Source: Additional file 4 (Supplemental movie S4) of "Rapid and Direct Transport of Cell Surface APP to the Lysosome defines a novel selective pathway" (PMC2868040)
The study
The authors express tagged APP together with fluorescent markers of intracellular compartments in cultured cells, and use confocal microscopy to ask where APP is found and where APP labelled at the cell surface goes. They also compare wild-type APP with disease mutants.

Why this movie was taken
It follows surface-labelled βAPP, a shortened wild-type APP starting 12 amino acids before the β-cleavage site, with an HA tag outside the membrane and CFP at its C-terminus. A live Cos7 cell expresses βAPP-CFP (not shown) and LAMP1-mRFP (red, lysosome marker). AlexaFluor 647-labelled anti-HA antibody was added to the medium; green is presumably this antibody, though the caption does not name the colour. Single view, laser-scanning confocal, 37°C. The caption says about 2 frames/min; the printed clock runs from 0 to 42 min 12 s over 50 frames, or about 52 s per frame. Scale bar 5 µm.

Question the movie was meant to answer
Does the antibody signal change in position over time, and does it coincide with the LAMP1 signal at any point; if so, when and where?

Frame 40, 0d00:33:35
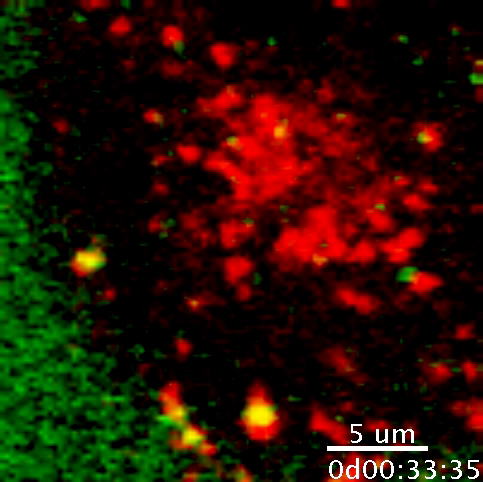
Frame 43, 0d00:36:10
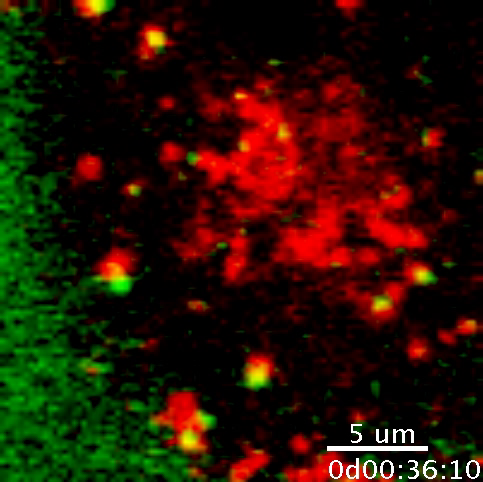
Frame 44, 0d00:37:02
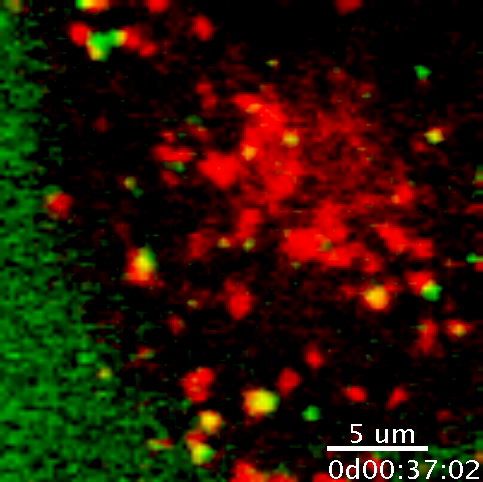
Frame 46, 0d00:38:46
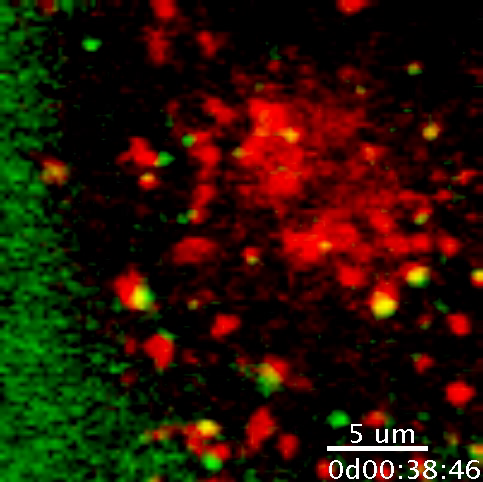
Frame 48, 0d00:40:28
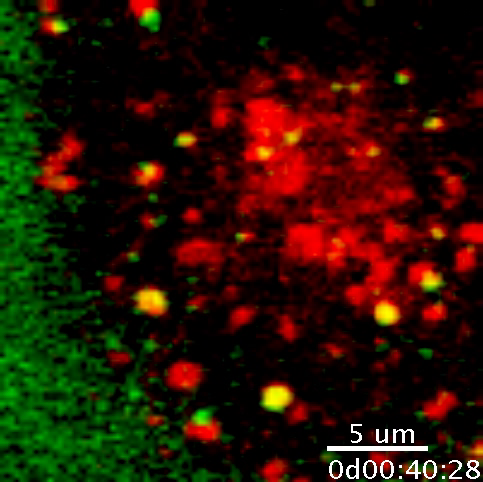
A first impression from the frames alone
A class of small antibody-LAMP1 puncta is almost immobile while larger loaded pairs travel micrometres. By eye, one small double-positive punctum beside the dark region recurs within roughly 0.6 µm of the same place in every displayed frame from 33:35 to 42:12. A second one about 3 µm from it holds its place from about 37:02, and the two cluster spots also scarcely move. Over the same time the lower organelle makes single steps of 1 to 2 µm. The notes record the cluster spots as persistent but do not describe a mobility split. Anchoring at ER or nuclear contacts, capture near the microtubule-organizing centre, or a terminal degradative state might explain it (inference). Repeated occupation of one site by different organelles is the alternative.

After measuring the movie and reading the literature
Two lysosome spots linger while others wander
In one cell, two of ten antibody-carrying spots followed stay within about 0.6 µm for the last nine minutes, but smaller spots move more and some larger ones are almost as still, so there is no sign of a separate class of small immobile lysosomes.

What could not be settled comes first. The claim needs an ER or nuclear marker, faster imaging and photoactivation, none available. The comparison with antibody-free lysosomes can be run but is weak, and in the late window it leans against my reading.

The first reader saw small antibody-LAMP1 puncta that hardly move while larger loaded organelles travel, and proposed a distinct immobile class. Two puncta do linger: 2 of 10 antibody puncta trackable in frames 40-50, in one cell. The right-hand one stays within 0.45 µm of its mean, with a flat mean-square displacement of about 0.2 µm²; one cluster spot behaves alike. An unbiased map of recurring sites finds only these two, and chance reoccupation is unlikely. Identity across 52 s gaps is inferred.

The class does not hold up. Of the four puncta named, one cluster spot wanders as far as the lower organelle and the upper punctum is loosely held. Size does not divide resters from movers: four puncta with less antibody than the two lingering ones all move more, while a larger one nearby is almost as still. Over 21-28 tracks, step length is unrelated to antibody content; an earlier relation came from the printed scale bar and clock. Held sites also change, with three different ones in frames 32-42. The right-hand punctum probably lay 2.2 µm away three frames before its quiet spell.

Is stillness special to antibody-carrying organelles? Antibody-negative LAMP1 organelles are held in 12 of 129 track-windows, far above scrambled frames, and a large one stays put for 12 minutes early on. But none of 10 is held in the late window, against 2 of 10 antibody puncta. These numbers cannot tell the groups apart. LAMP1 linking is also unreliable, since scrambled frames yield as many tracks. In the full-length APP movie no site is held, though smaller puncta were slightly slower at one linking gate.

The best reading, about 75%, is ordinary endolysosome behaviour: minutes-long confined pauses broken by moves, perhaps commoner near the nucleus. Published work shows slower, confined vesicles near the nucleus, alternating diffusion and runs, and ER or vimentin tethers. What causes these two pauses is untested.

In the passages read, the source paper does not discuss motility, and Fig. 7B ends at 30 min, before this window. Little here merits pursuit.

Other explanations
1. Location-dependent motion, as a contributor: about 50%. For: 11 of the 12 held antibody-negative track-windows lie in the right or cluster regions (11/102 against 1/27 elsewhere); left-edge E and lower-left L2 roam widely. Against: green median steps are no lower on the right (0.36-0.88 µm against 0.19-0.88); 11/102 against 1/27 is a small difference.
2. ER, vimentin or nuclear anchoring of A and B1: about 20%. For: such tethers exist (PMC8316374, PMC10505911); MSD plateaus; no antibody-negative track held in the same window. Against: probable 2.2 µm excursion of A; no ER, microtubule or nuclear marker, so untestable here.
3. Distinct small immobile or terminal class: about 5%. Against: smaller puncta move more; B2 mobile; S3 has no held site. For: S3 size trend at one gate.
4. One site occupied in turn by different organelles: about 10%. Chance is unlikely, but a preferred dock cannot be excluded at 52 s sampling.
5. Fixed artefact: under 2%. A and B1 jitter and vary in intensity, and no frames repeat.

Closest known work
Nearest: PMC9035719 (opened): 3D tracking of endocytic vesicles in A549 finds slower, more confined lateral motion near the nucleus. Same: confined and mobile vesicles coexist. Differs: cargo, cell type, speed and statistics.
PMC8316374 (opened): SNX19 tethers endolysosomes to ER; mostly static LAMP1 puncta beside motile ones. Here no ER marker.
PMC3908945 (opened): single lysosomes alternate diffusion and directed runs; larger ones diffuse less, opposite to the claimed split.
PMC10505911 (opened): vimentin/RNF26 perinuclear anchoring of endolysosomes.
PMC12864862 (abstract only): states perinuclear lysosomes are less mobile.
Left as new: only that two puncta carrying βAPP antibody pause this way in a Cos7 cell.

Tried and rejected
First-pass tracking gave antibody content against step rho 0.46-0.58 (P<=0.003), but seven 'tracks' were the scale bar and clock; masked, it vanished. My earlier use of matching LAMP1 median steps as decisive was withdrawn after the windowed and scrambled-frame tests. Whole-frame registration followed organelle motion and was not used as drift. The occupancy map recovers the two visible held spots and finds none in S3.

